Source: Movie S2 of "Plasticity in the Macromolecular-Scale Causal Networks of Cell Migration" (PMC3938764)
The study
The authors film single, randomly migrating H1299 human lung carcinoma cells on fibronectin-coated glass, measure many features of their cell-matrix adhesion complexes (CMACs), F-actin, shape and speed, and test statistically which features help predict later values of others.

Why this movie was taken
It is the example of a cell treated with a ROCK inhibitor (Y-27632, 25 µM), one of two perturbations compared with DMSO controls. Imaging began about 2 h after treatment started and the drug stayed on; medium was serum-free. Confocal images every 5 min for 8 h (printed clock 0 to 480 min). Three panels show the same field. Left: raw images, EGFP-Paxillin (green, marks CMACs) and RubyRed-LifeAct (red, marks F-actin). Centre: segmentation over the EGFP-Paxillin channel, cell boundary in dark blue, CMACs outlined in red. Right: tracked CMACs, trajectories colour-coded for time, up to 10 time points shown. Scale bars (first frame) 50 µm.

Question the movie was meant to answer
How do the adhesions, shape and movement of a cell behave over 8 h under ROCK inhibition?

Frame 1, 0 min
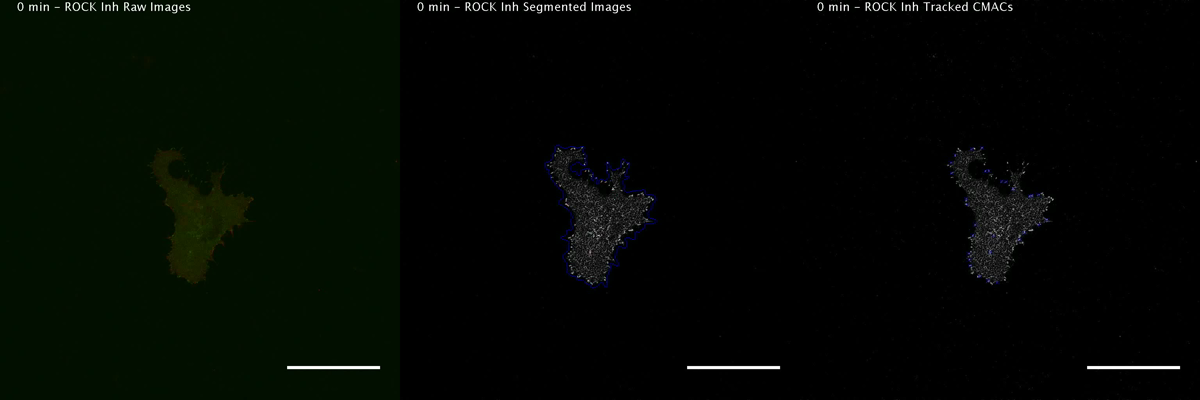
A single H1299 carcinoma cell is crawling on fibronectin with its contractile machinery dampened. Normally, Rac- and Arp2/3-driven actin polymerisation pushes the edge out, and integrins under it bind fibronectin and recruit paxillin into small nascent adhesions. RhoA-ROCK signalling raises myosin II activity, both by phosphorylating its light chain and by inhibiting the phosphatase. The resulting tension bundles actin into stress fibres, enlarges some adhesions and helps pull the rear free. Y-27632 weakens that arm, so the experiment asks how adhesions, shape and movement behave when protrusion continues with little ROCK-driven pull.

After about 2 h in drug, the cell is well spread, roughly 55 by 75 µm, but has no single clear front. It extends a curved arm, a thin forked process and a broad corner, separated by concave edges, which fits weak contractile coordination between competing protrusions. EGFP-paxillin marks mostly small, short adhesions dotted around the margin and at protrusion tips, with few long plaques; the finer interior speckle may be partly diffuse paxillin sharpened by processing. LifeAct is dim and shows no obvious thick stress fibres at this resolution. All this is expected under ROCK inhibition, but without the pre-drug state or a control here, the drug's contribution is inferred. Direction and adhesion turnover cannot be read yet.

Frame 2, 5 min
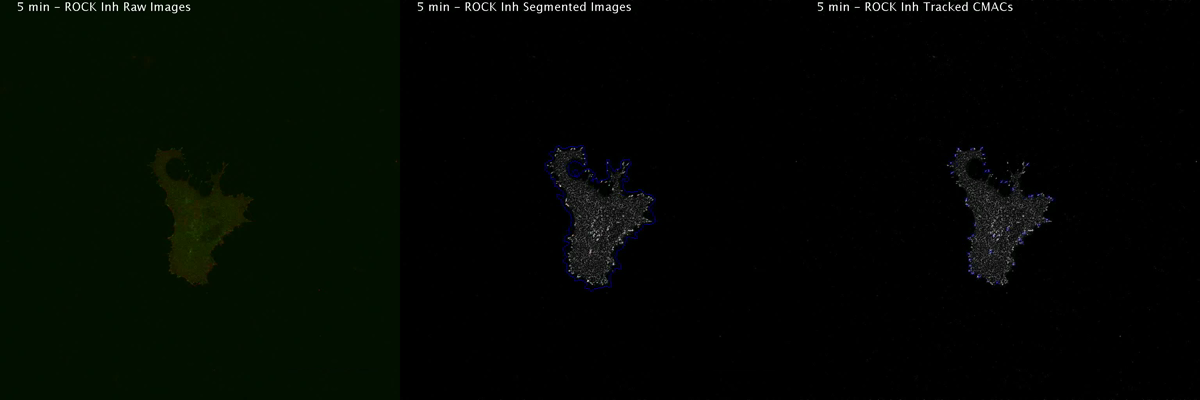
The cell holds its ground over these five minutes. The curved arm, the broad corner with its small spike and the forked process keep almost the same outlines, so no protrusion has yet won. The one clear change is at the narrow end opposite the arm, where one corner spreads by about 3 µm. Actin polymerisation is probably already pushing there, but one step of five minutes is too short to call a direction.

Many paxillin adhesions stay in place along the margin, at the fork tips and in the gap between arm and fork, so these sites last at least five minutes. They are probably still coupled to fibronectin through integrins. Low ROCK-driven tension need not mean that adhesions vanish quickly, although exchange of paxillin molecules within them would be invisible here. A few central puncta stand out more, perhaps from paxillin gathering or a slight focus shift.

The earlier note called the fork a protrusion, but its static adhesions fit a thin remnant left by retraction equally well.

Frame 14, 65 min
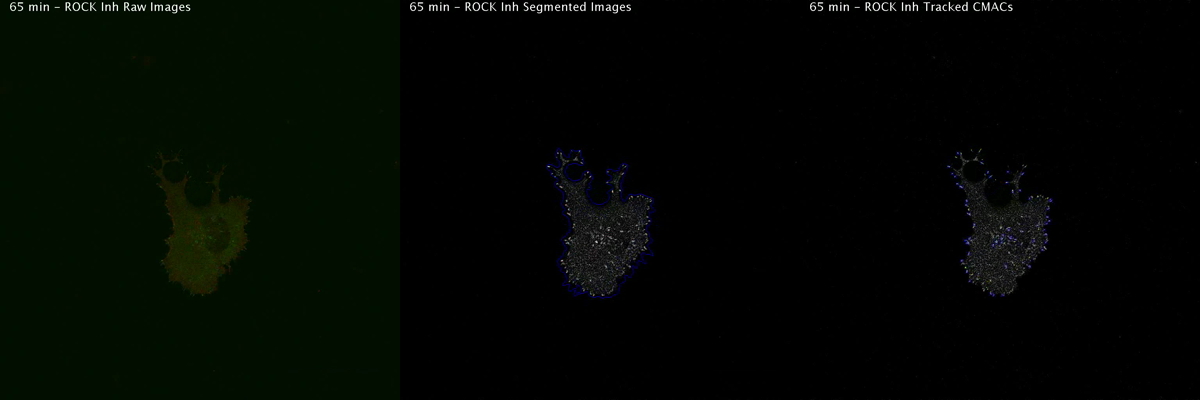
The cell is now picking a direction, away from the arm and fork. The concave flank between the broad corner and the narrow end pushes out by roughly 12 µm, starting as small adhesion-tipped spikes and then filling in until the edge is convex. The narrow end also advances about 5 µm. Small paxillin adhesions dot this new margin, as expected if actin polymerisation drives it forward over fresh integrin contacts. The cell gains more area here than it gives up, and its footprint grows by about a tenth, so it is spreading as well as moving.

On the opposite side, the arm thins into branched strands and the gap beside the fork deepens into a smooth arc, while adhesions at their tips barely move. The cell body seems to be draining from sites that stay attached, probably because weak ROCK-driven contraction cannot pull them free. The arm and fork therefore now read better as trailing remnants than as competing protrusions.

A cluster of central paxillin puncta persists beside a dark oval, probably the nucleus, with a group of bright LifeAct spots next to it. These could be long-lived ventral adhesions, but their place against the nucleus also fits actin around internal vesicles or stored reporter, so they are weak evidence about adhesion turnover.

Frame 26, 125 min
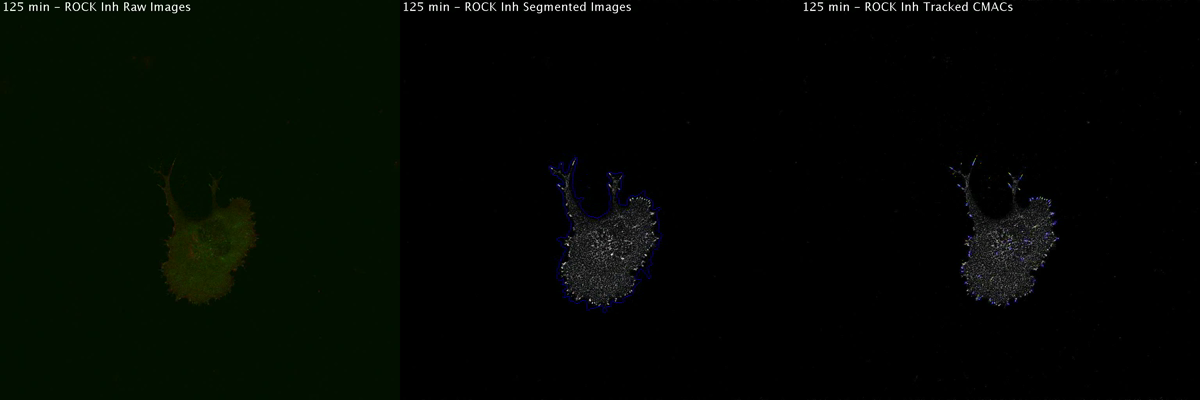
The cell keeps creeping away from the arm and fork, but slowly: its leading end gains about 5-8 µm in an hour and the adjoining flank a little less, short of the fastest edge in the hour before. Small paxillin adhesions still line this margin, each seemingly at the tip of a short spike, and none matures into a large plaque. The probable nucleus and the central puncta hardly shift, so the edge is advancing more than the body.

The tail changes more abruptly. The arm ends in an open curl made of an outer strand and an inner prong. The outer strand shortens first, up to about 85 min; the prong then detaches or collapses at about 90-95 min, so the hollow it enclosed joins the neighbouring gap. A few paxillin puncta stay behind in the gap, probably adhesion material left on the fibronectin. The outer tips stay anchored while arm and fork thin. The edge between them becomes a smooth, deepening arc, which suggests that cortical or membrane tension persists despite ROCK inhibition. That tension can thin the tail, but apparently cannot yet free its end.

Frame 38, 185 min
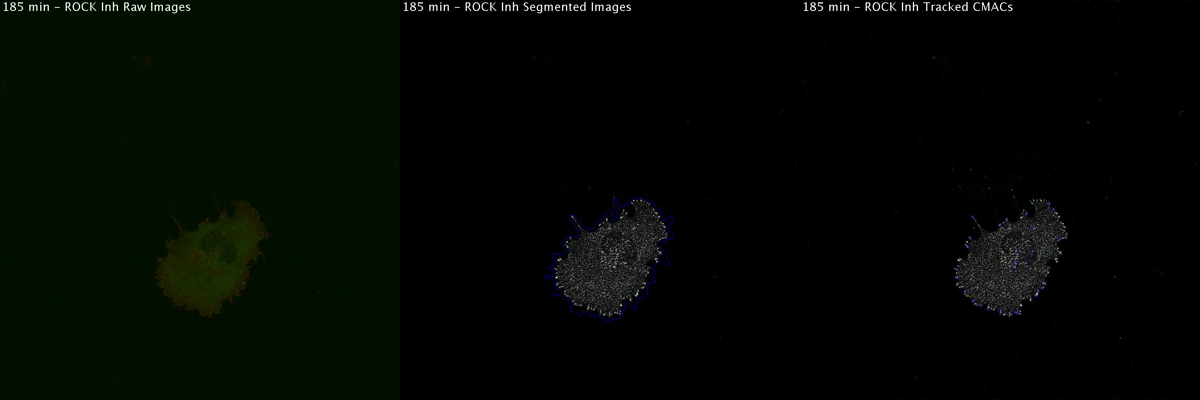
The cell finally draws out of its tail, and weakened contraction slows this release rather than preventing it. The arm and fork lose their side branches by about 155 min and become thin, straight strands. Their outer paxillin spots then fade largely in place while the strands thin, and by 185 min only short stubs still hold clear paxillin. The tips fade without being dragged toward the body, so the tail probably leaves mainly by adhesion disassembly and thinning, perhaps with breakage. Residual myosin activity and membrane tension could supply the pull.

As the strands weaken, the smooth arc between them fills out, and from about 155 min small paxillin adhesions appear along it. The former rear edge is probably becoming adhesive and protrusive again, now that it is no longer stretched between anchors.

The opposite end advances by 5-9 µm and the broad corner also spreads outward, each with small adhesions. Losing the tail therefore makes the cell rounder but not smaller, because spreading elsewhere more than replaces the lost strands. It brings no obvious surge forward, and polarity remains weak.

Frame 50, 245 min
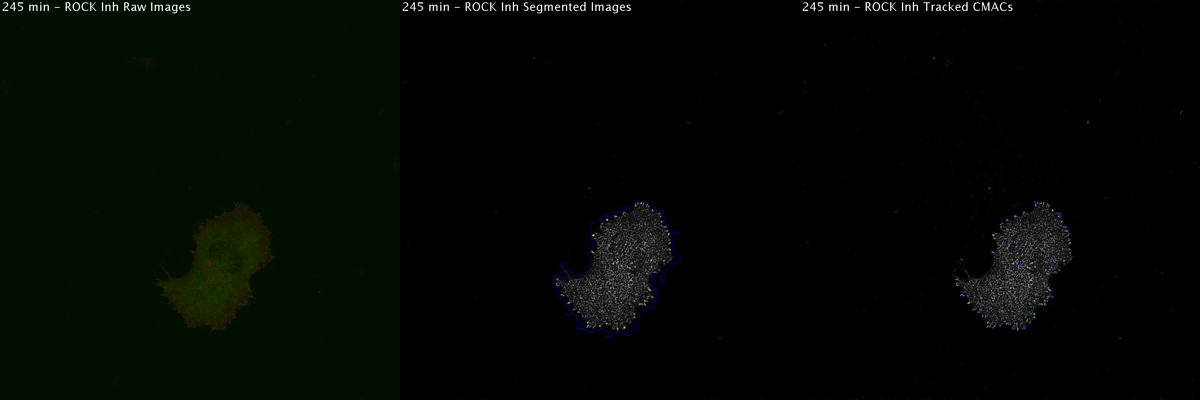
The cell pulls in its former rear in a short burst, so slow tail release does not mean the body cannot retract. The flank at the base of the arm stub still holds at 200 min, then gives way within five minutes: a bite about 8 µm deep is open by 205 min and about 11 µm by 215 min, after which it deepens only slowly, to about 15 µm. Residual myosin, perhaps driven by other kinases such as MLCK, and cortical tension could pull it in once local adhesions fail. The arm stub is lost with this collapse.

The neighbouring edge keeps its adhesions, so the recovery proposed at 185 min was only local. From about 225 min the corner beyond the bite narrows into thin strands whose paxillin tips stay attached: a new tail forming in the same way.

The central paxillin puncta fade into the cytoplasm by about 215 min, while the LifeAct spots beside the nucleus remain, so the two signals do not mark one fixed structure. The probable nucleus shifts about 4 µm away from the bite, perhaps as internal forces rearrange. The far end advances by up to about 9 µm over small adhesions, leaving a two-lobed cell without a dominant front.

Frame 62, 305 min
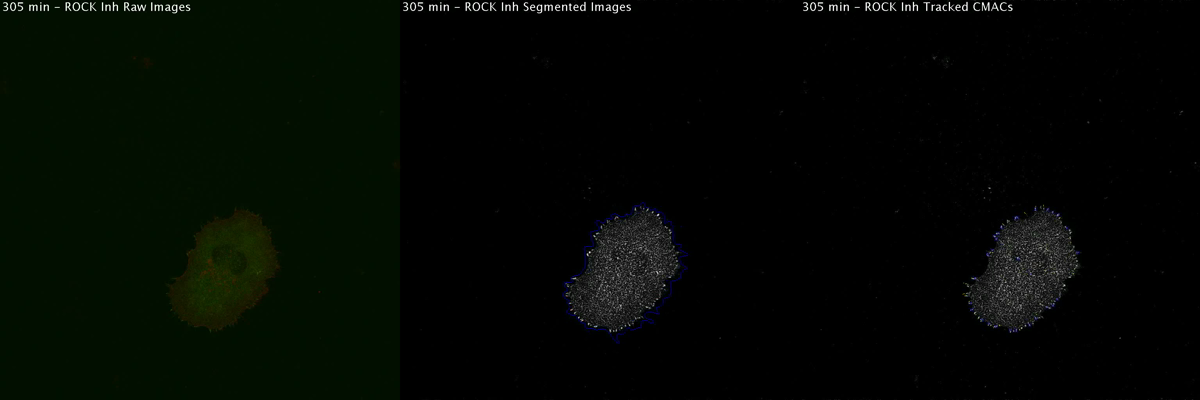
The cell smooths into a compact oval with small adhesions almost all round and no dominant front. Its new tail is gone within about 40 min, far faster than the first: the thin strands shorten by 265 min and the corner then rounds up and retreats a few micrometres. This tail was smaller and had fewer paxillin sites, so release speed probably depends on how much adhesion must fail, as well as on ROCK-dependent pull.

Both concave flanks fill in. The one opposite the bite extends over small adhesions and is convex by about 285 min. The bite fills more gradually, mainly after the strands have gone, while an adhesion at its edge stays nearly fixed throughout. Actin-driven spreading from the flanks fits this, perhaps helped by relief of the edge tension between anchors.

The previously advancing far end stalls. Without a clear contractile rear, protrusion probably spreads around the margin, so edges remodel with little net travel.

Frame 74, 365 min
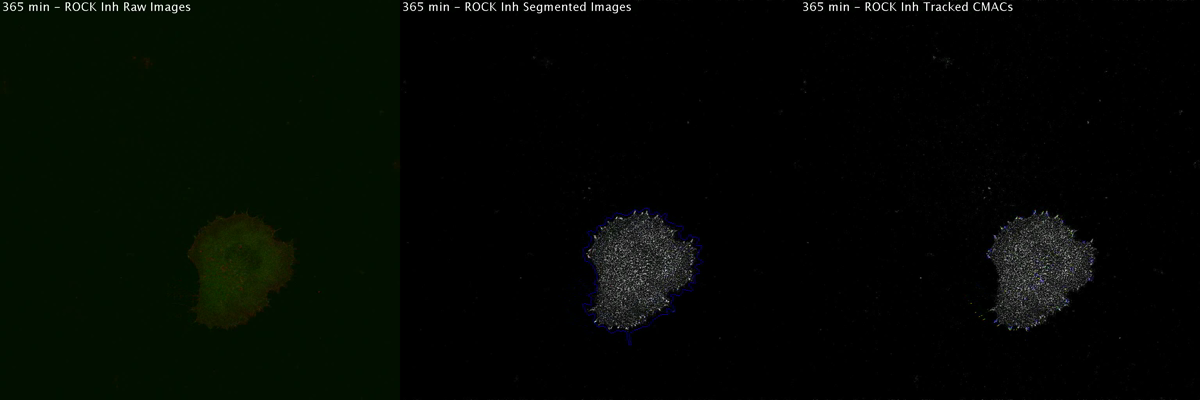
The cell leaves its nearly round state and regains a weak axis: one flank advances first, and the end diagonally across from it withdraws later. A lobe begins to emerge from the flank near the probable nucleus by 315 min, extends clearly through 335 min, then broadens more slowly. Small paxillin adhesions dot its margin, consistent with local actin polymerisation supported by new integrin contacts. The notch below the lobe largely fills by 365 min.

The opposite end yields slowly at first, then retreats mostly after 345 min without drawing out a long tail. Its nearby concave flank stays smooth, while the corner at the flank's other end remains pinned by adhesions. Probably, edge failure at one end lets residual tension pull the margin in, with little dependence on fast ROCK-driven contraction.

The probable nucleus shifts toward the lobe, so the body now moves modestly too. The rounded state at 305 min was therefore a brief pause. Tracked central puncta come and go around 335-355 min, but may be speckle rather than adhesions.

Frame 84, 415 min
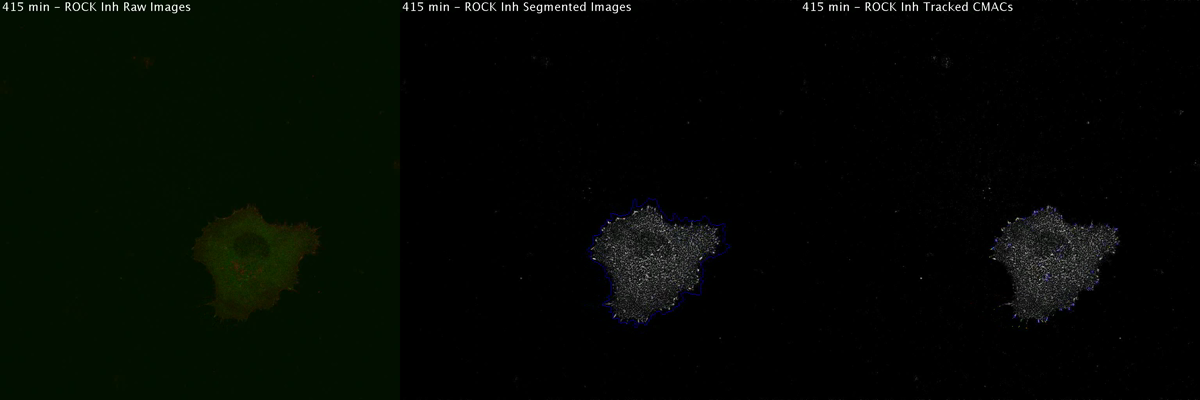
The cell strengthens its weak axis by concentrating protrusion in the lobe. The lobe creeps until about 380 min, then extends faster and narrows into an arm, its tip gaining about 13 µm. Small paxillin adhesions line its sides and tip, as expected if locally persistent actin polymerisation is stabilised by new integrin contacts.

The opposite flank curves steadily inward, by up to about 10 µm, between corners that hold or yield less. The lower end also retreats, and by 415 min its corner trails fine strands with attached tips, an early version of the earlier tails. Residual tension therefore still moves membrane between anchors, while the anchors themselves fail late. With one side advancing and the other yielding, the cell's centre moves about 9 µm in 50 min, faster than in the preceding hours. The probable nucleus moves about 7 µm, away from this withdrawing end and toward the margin beside the lobe, so it is not simply following the arm.

One central paxillin cluster stays nearly fixed from about 375 min, close to the group of LifeAct spots that has sat beside the nucleus for hours. Those spots shift with the moving cell body rather than staying put on the fibronectin, which fits internal actin or stored reporter better than ventral adhesions. Whether the fixed cluster is an adhesion remains open.

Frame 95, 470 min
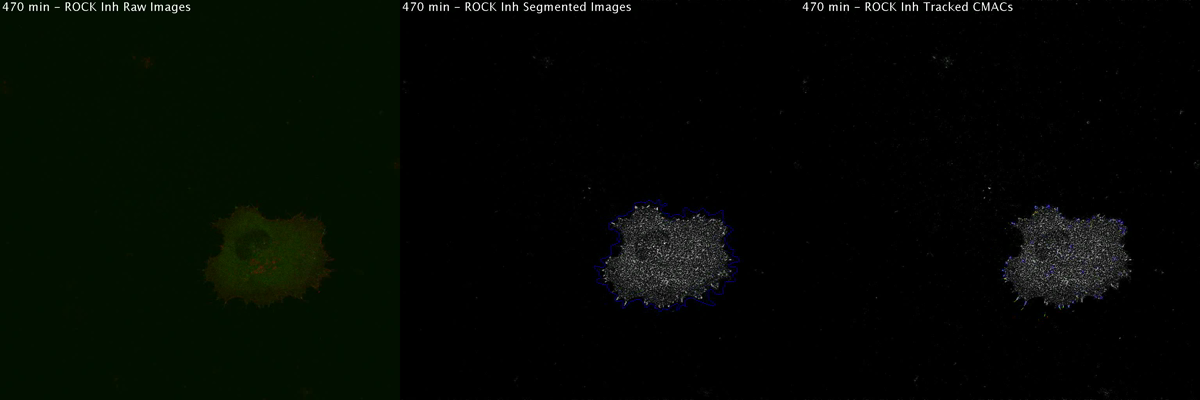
The cell turns its pointed arm into a broad front and swaps the roles of edge and anchor behind it. The concave flank between the two rear corners refills over small paxillin adhesions by about 425-435 min, then bulges into a lobe. Its upper corner gives way next: by 435-440 min the margin has pulled in, leaving a strand whose paxillin tip stays put. The strand is gone by 450 min, and a smooth bite deepens beside the probable nucleus. Adhesion failure there probably lets residual tension draw the edge in.

The lower end also retreats on thin strands with attached tips, but draws out no long tail, so the early tail I described did not develop further. On the arm side, the neighbouring flank fills in, most clearly after 450 min. Numerous small adhesions line it, consistent with actin polymerisation spreading sideways rather than focusing at one tip.

The LifeAct spots beside the nucleus persist. The probable nucleus moves only a micrometre or two while the cell's centre shifts about 8 µm toward the new front, so the nucleus ends up near the trailing margin. This is real travel, about 9 µm per hour, in a cell whose rear lets go piece by piece rather than all at once.

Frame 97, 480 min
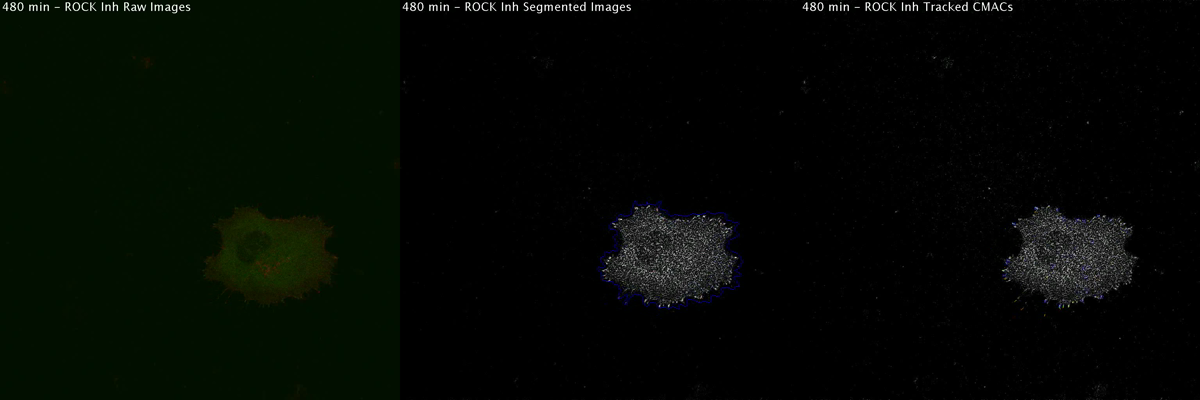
The cell ends the recording still pushing out its broad front, on the side across the body from the probable nucleus. Two corners there advance by about 4-5 µm, carrying small paxillin adhesions forward, while the short stretch between them barely moves and becomes a shallow notch. Actin polymerisation probably pushes only where new integrin contacts hold, so the front advances as separate lobes rather than as one sheet.

The rear gives way at the same time. The lower margin below the opposite lobe draws in by up to about 5 µm, mostly in the last five minutes, and leaves short strands with attached tips. The area it gives up, roughly 100 µm², nearly matches what the front gains, so the cell moves without changing size. The bite beside the probable nucleus holds, and the LifeAct spots next to the nucleus persist.

Over eight hours, this cell keeps mostly small adhesions, spreads over a larger area and changes its direction of protrusion. It can retract, sometimes quickly, but its first tail took hours to clear. Weak ROCK-driven tension explains this plausibly, although one treated cell without its control cannot prove it.

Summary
The cell moves by coupling actin-driven protrusion to integrin adhesions, while tension pulls in edges whose anchors fail. With ROCK inhibited, small paxillin adhesions keep lining each advancing margin, but withdrawal is uneven. At 0 min the cell has an arm, a fork and a broad corner. By 65-125 min it advances away from the arm and fork, which thin into tethered strands with a smooth arc between them, and these shrink to stubs by 185 min. The flank at the arm's base then collapses, mostly within 10 min (200-210 min), and a smaller second tail clears by about 265 min. The cell is nearly oval at 305 min, then extends a new lobe that becomes an arm by 415 min and a broad front by 480 min.

The cell also spreads: its area grows from about 2,000 to 2,800 µm², most of it by 305 min. Its centre shifts by about 45 µm along a path that turns by roughly a right angle. It almost stalls at 245-305 min (under 3 µm per hour) and is fast again, about 10 µm per hour, after 365 min. The probable nucleus moves about 20 µm after 125 min.

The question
The movie answers it partly. The adhesions stay mostly small and peripheral, and a few puncta remain where the arm's inner prong collapsed (125 min onward). Shape alternates between tailed, compact and multi-lobed (125, 245, 305, 415 min). Net movement averages under 6 µm per hour. Tail release can be slow (65-185 min), yet flank retraction can be quick (200-210 min), so the drug does not abolish retraction.

The study's DMSO example cell travels faster and straighter, about 10 µm per hour net over its 405 min, and spreads little. Its adhesions stand out more strongly from the cytoplasm but are not clearly larger at this resolution; those of the Rho-activated cell are. In other cells, Y-27632 leaves small peripheral adhesions that live longer than controls, and myosin phosphorylation partly recovers by 6 h (PMC12386929). Both fit slow tails with some residual pull. One cell per condition cannot show that ROCK inhibition causes these differences, and recording starts 2 h into treatment. Five-minute sampling and fine speckle also limit adhesion lifetimes.

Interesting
1. Concave edges stay smooth between pinned corners (125, 245, 415 min), suggesting residual tension. The shape is clear, but its source is uncertain: ROCK-independent myosin, cortex or membrane. On micropatterns, U2OS cells form such arcs even without myosin IIA (PMC8391736). Laser-cutting the edge or an anchor, with and without blebbistatin or an MLCK inhibitor, would measure recoil.

2. Concave edges refill with adhesions, sometimes after a nearby tail goes (155-185, 265-305 min). Tension relief may permit local protrusion. I am moderately sure of the sequence, not the cause, since the 415-435 min refill preceded its neighbouring anchor's release. Cutting a tail while imaging a Rac biosensor and a membrane-tension probe would test it.

3. Bright LifeAct spots sit beside the nucleus through most of the recording and travel with the cell body, standing out more in later hours. A central LifeAct focus also appears in the DMSO cell, so it is not obviously a drug effect. The spots could be actin on endosomes or the Golgi, or reporter stored in lysosomes; podosome-like structures are less likely because the spots move with the body. Confidence is moderate that they are internal, low on which. Confocal stacks with LAMP1 and Golgi markers, plus phalloidin staining, would distinguish these.

